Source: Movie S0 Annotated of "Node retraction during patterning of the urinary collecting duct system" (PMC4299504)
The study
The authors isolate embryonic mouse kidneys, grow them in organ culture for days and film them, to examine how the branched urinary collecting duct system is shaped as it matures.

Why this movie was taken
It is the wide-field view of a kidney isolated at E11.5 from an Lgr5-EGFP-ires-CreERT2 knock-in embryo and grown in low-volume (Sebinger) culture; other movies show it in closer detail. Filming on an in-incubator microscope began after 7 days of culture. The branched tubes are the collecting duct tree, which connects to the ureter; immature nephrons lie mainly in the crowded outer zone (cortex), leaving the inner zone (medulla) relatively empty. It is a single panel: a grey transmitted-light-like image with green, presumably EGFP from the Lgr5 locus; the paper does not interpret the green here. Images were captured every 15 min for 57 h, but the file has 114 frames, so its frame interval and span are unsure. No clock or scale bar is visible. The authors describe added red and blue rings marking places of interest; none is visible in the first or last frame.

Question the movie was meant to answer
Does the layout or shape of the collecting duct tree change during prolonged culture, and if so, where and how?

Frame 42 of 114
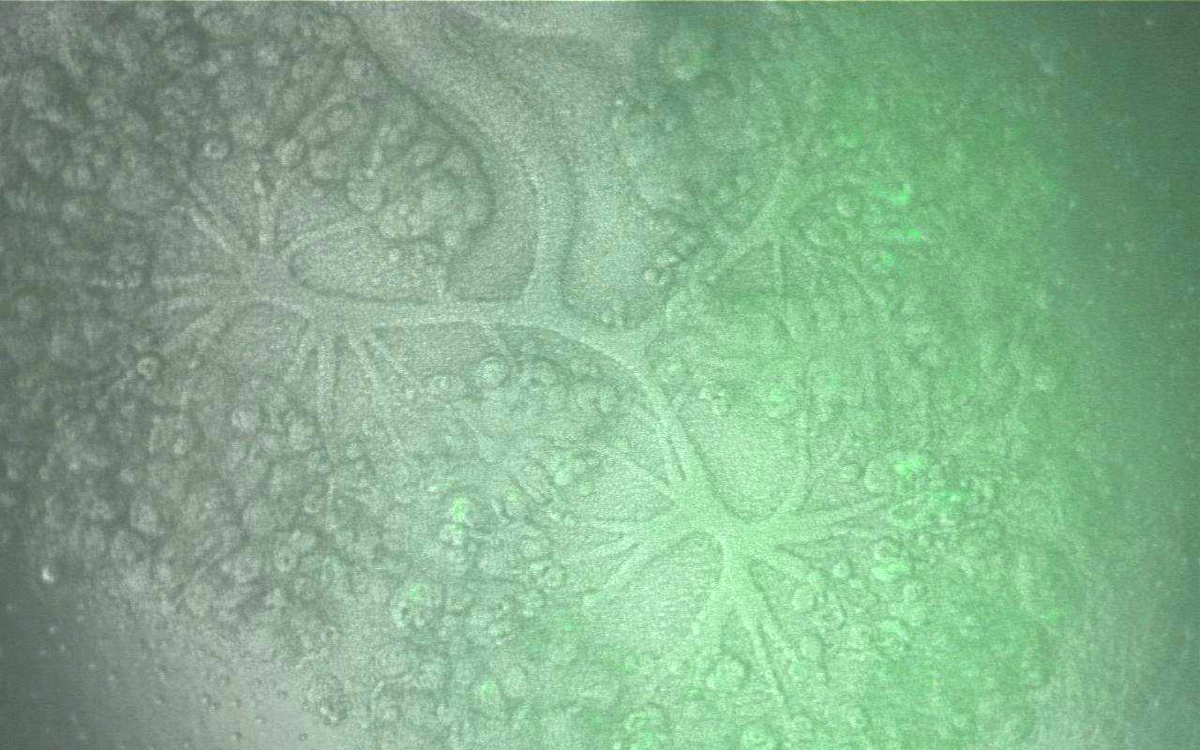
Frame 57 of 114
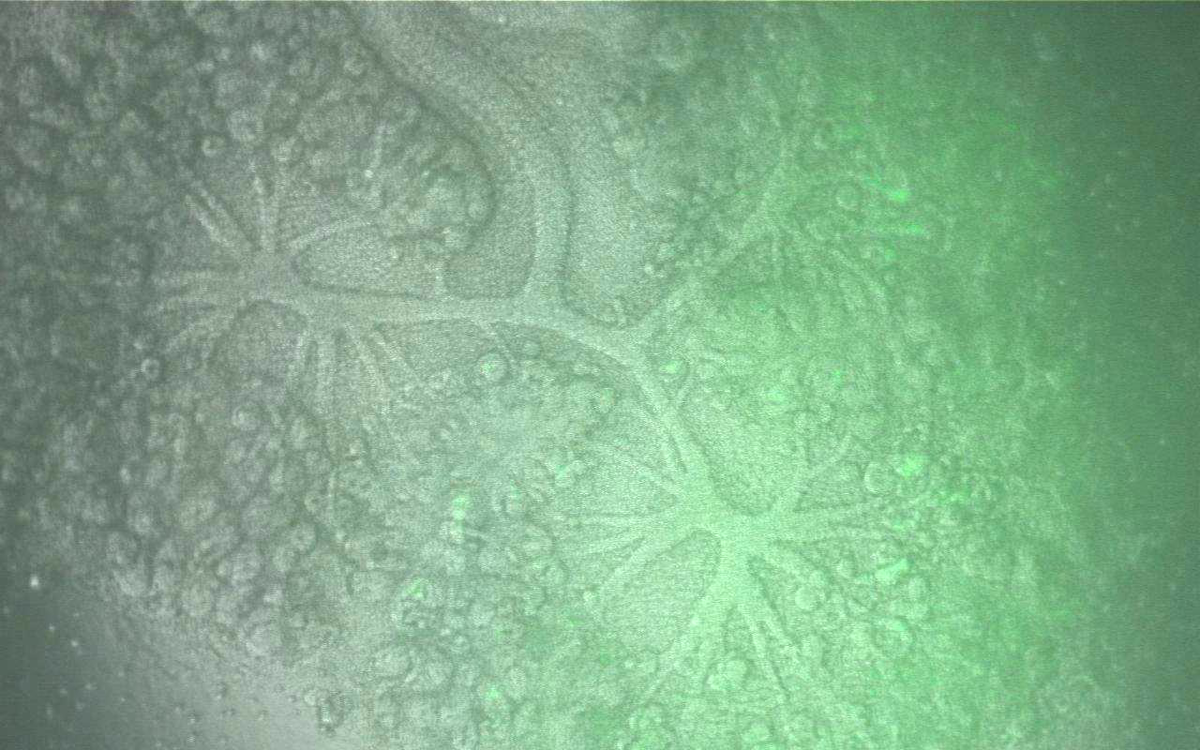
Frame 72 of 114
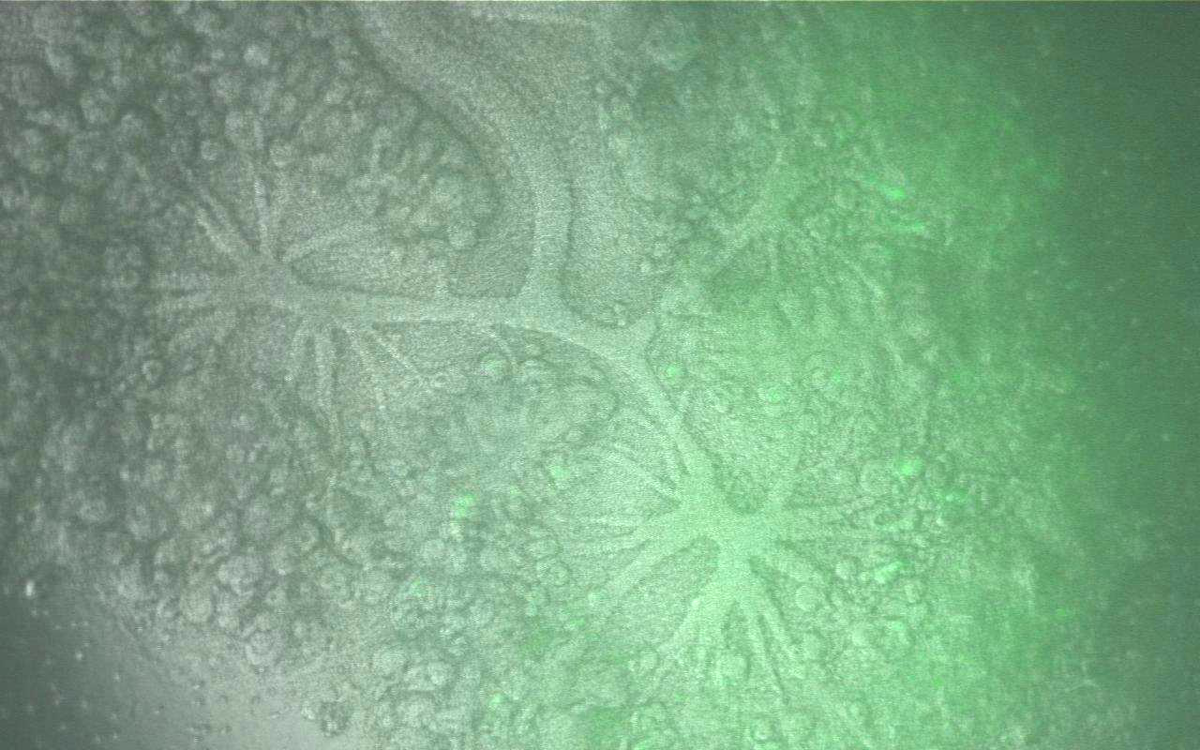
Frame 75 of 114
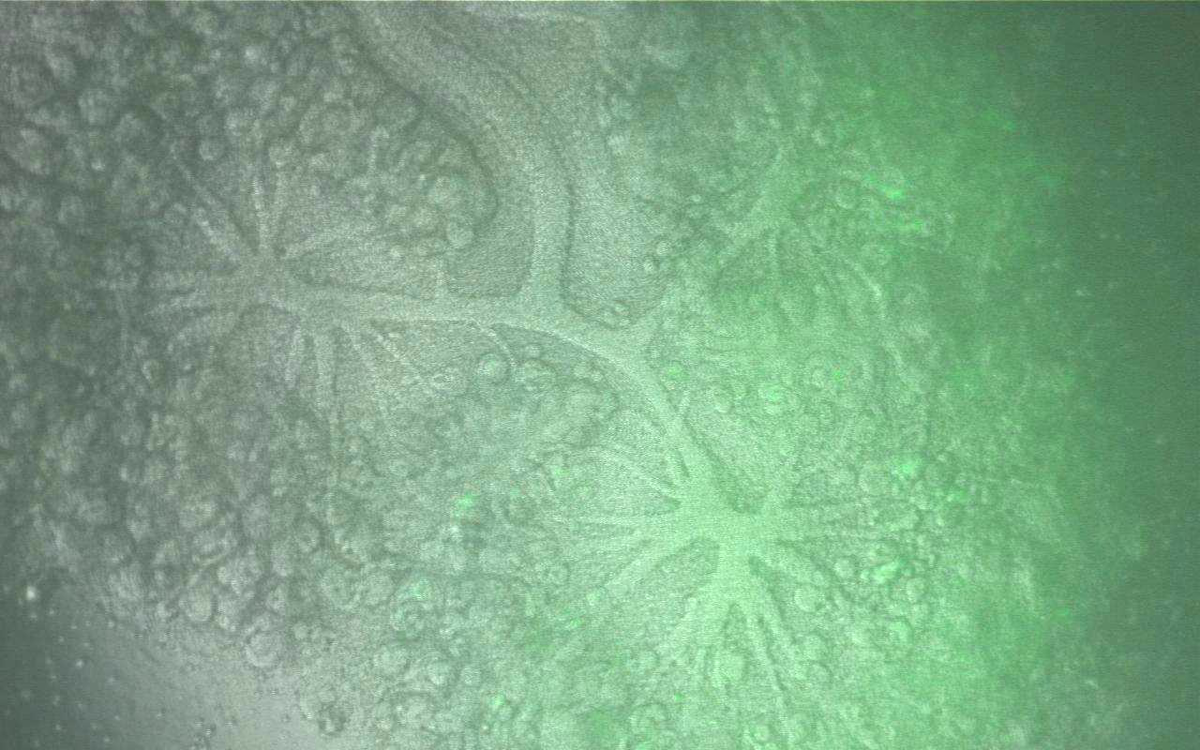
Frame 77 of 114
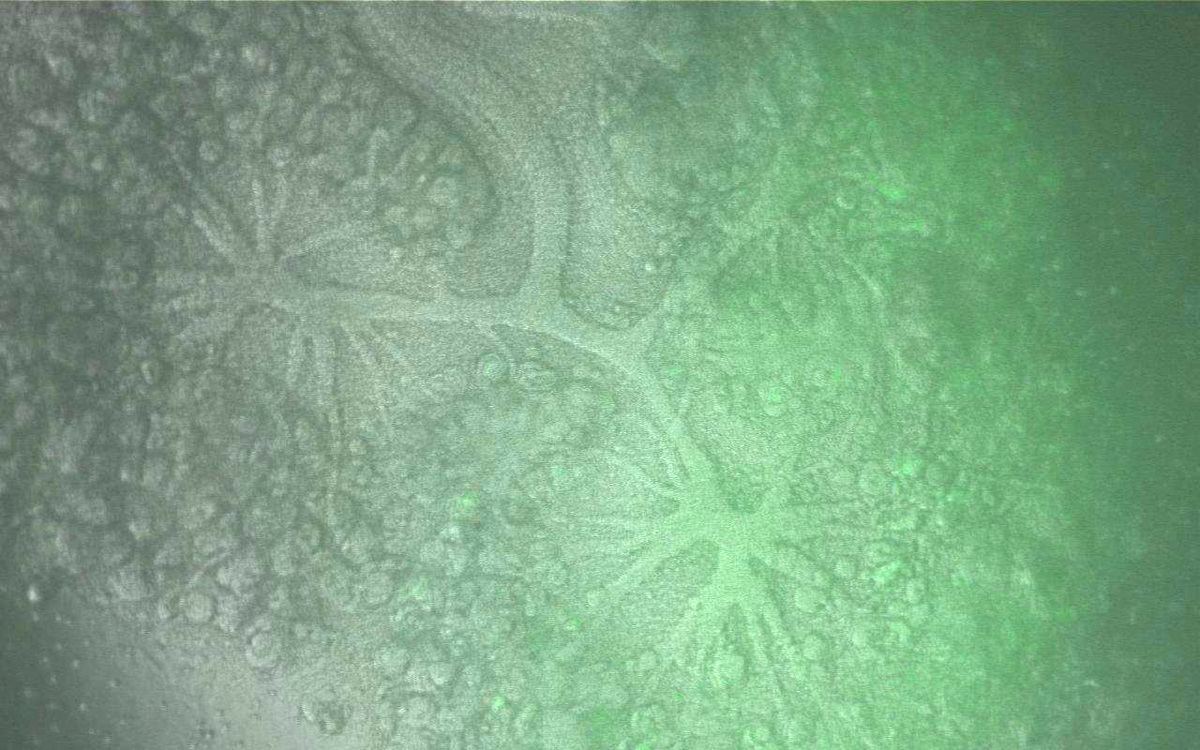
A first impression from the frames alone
The lower node changes from a short chain of junctions into one broad hub with a denser fan of ducts. Early on, the arm seems to meet one group of ducts, continue briefly as an outward trunk, and give off a second group. From about frames 62-68 these junctions look like one broad star, with more thin, closely spaced ducts visible on its outward side. The notes treat the fork that moves outward as an exception to retraction. Another reading is that several short inter-node segments are absorbed while duct bases merge, so a dichotomous hierarchy becomes one multi-duct junction without new budding. Inner junctions could then collapse while one outer crotch moves outward by basal merging. The wide hub and denser fan are seen; the absorption is inference. Ducts coming into focus could raise the apparent count.

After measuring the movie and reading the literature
Kidney duct junction swells into a hub
In one cultured mouse kidney a junction of urine-collecting ducts becomes roughly one and a half times wider, but the two short tubes measured inside it do not disappear, and whether more ducts reach it could not be tested.

What could not be tested comes first. The first reader saw a denser fan of ducts at this node. My counts on circles show no rise, but when I added four artificial ducts the method found only one or two of them. The question stays open. Whether duct bases merge is also open, because the image has no wall or lumen label and no depth. No second Sebinger kidney is available.

The broad hub is real, at one node. The neck between the west ducts and the east and south ducts widens from 28 to 45 px, and a second edge track agrees. The south trunk widens from 24 to about 40 px at frame 65 and then narrows to 34.5. Widening is gradual from about frames 42-57. Contrast is unchanged at frames 57-72 but falls from about 84.

The chain is not lost. In two of two segments measured, the segment persists: the south trunk is about 50, 47 and 58 px long at frames 1, 65 and 114, and the segment across the neck about 97 px at the start and 90 at the end. The slight shortening of the second goes with the first reader's idea but is far from absorption.

The most likely reading is that old inner ducts become stouter at junctions that persist, while outer forks slide toward them. The paper already shows this: Figure 3 is this node, with four retracting forks and bars that fall about 20% short of the later tubes, and the annotated movie rings it for expansion in girth. The left node of the same kidney also has a widening trunk, 22.5 to 32 px.

One detail is left. After frame 65 the south crotch moves outward by about 16 px and the lower-left bay by about 13 px. Tissue beside the hub drifts by up to 12 px over the movie, so part of this is drift; roughly 10-13 px of the south crotch movement remains. Of six edges tracked here only these two exceed drift; two are unclear, one stays and one moves inward. At the left node, one of three moves out. Hub swelling, merging of duct bases, or flattening could each cause it, and the late narrowing of the south trunk counts against simple swelling. It is a small lead from one kidney. Membrane-labelled z-stacks of several cultures, measuring crotch positions and lumen outlines, would decide it.

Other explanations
1. Absorption of inner segments into one junction (first reader), about 7%: against, 2 of 2 measured segments remain at 115% and about 93% of their starting length; for, the second is slightly shorter and the west crotch moves in by 13.5 px, part of which may be drift (SW tile dx +10.2, NW +0.6). Segments on single side branches were not measured.
2. Merging of duct bases (zippering), about 15% as a contributor: for, south crotch moves about 16 px outward after fr 65, roughly 10-13 px after subtracting tile drift; the later narrowing of the south trunk also sits badly with simple swelling. Against, nothing direct. Cannot be decided without wall labels.
3. Flattening, focus or phase halo, about 25% as a contributor: for, wedges darken from about fr 55 and contrast falls after fr 84. Against, contrast unchanged at frames 57-72. My round-body size control was too coarse to test flattening.
4. New budding, or existing ducts coming into focus: untested; the count method could not detect them.

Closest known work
PMC4299504 (opened, the source): same node, same broadening and retraction of outer forks. Left as new: only the outward movement of 2 of 6 inner edges after frame 65. PMC3219680 (passages opened): Cer1 overexpression enlarges the pelvis and reduces the distance to the first branch points; fixed E15.5 kidneys, no junction followed in time. Potter 1972 (not opened, cited in the source): early branches dilate and calyces expand outward. PMC4448276 (abstract opening only): spacing of branch tips, a different question.

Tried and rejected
Duct counting failed its positive control. First test of drift, tiles and repeat tracking returned nothing and was rerun in smaller parts. No repeated frames: minimum frame difference 6.2 against a median of 7.0. Edge tracks NE_E, arm_w and Etrunk_w, and the arm widths and left trunk at x=420, jumped and are not used. The claim in my first draft that all inner walls move outward together was wrong and is withdrawn. At the left node the other two edges do not move out net (upper crotch 32.5 to 33, after 39.5; fan crotch 33 to 21). Seven searches found no other live record.

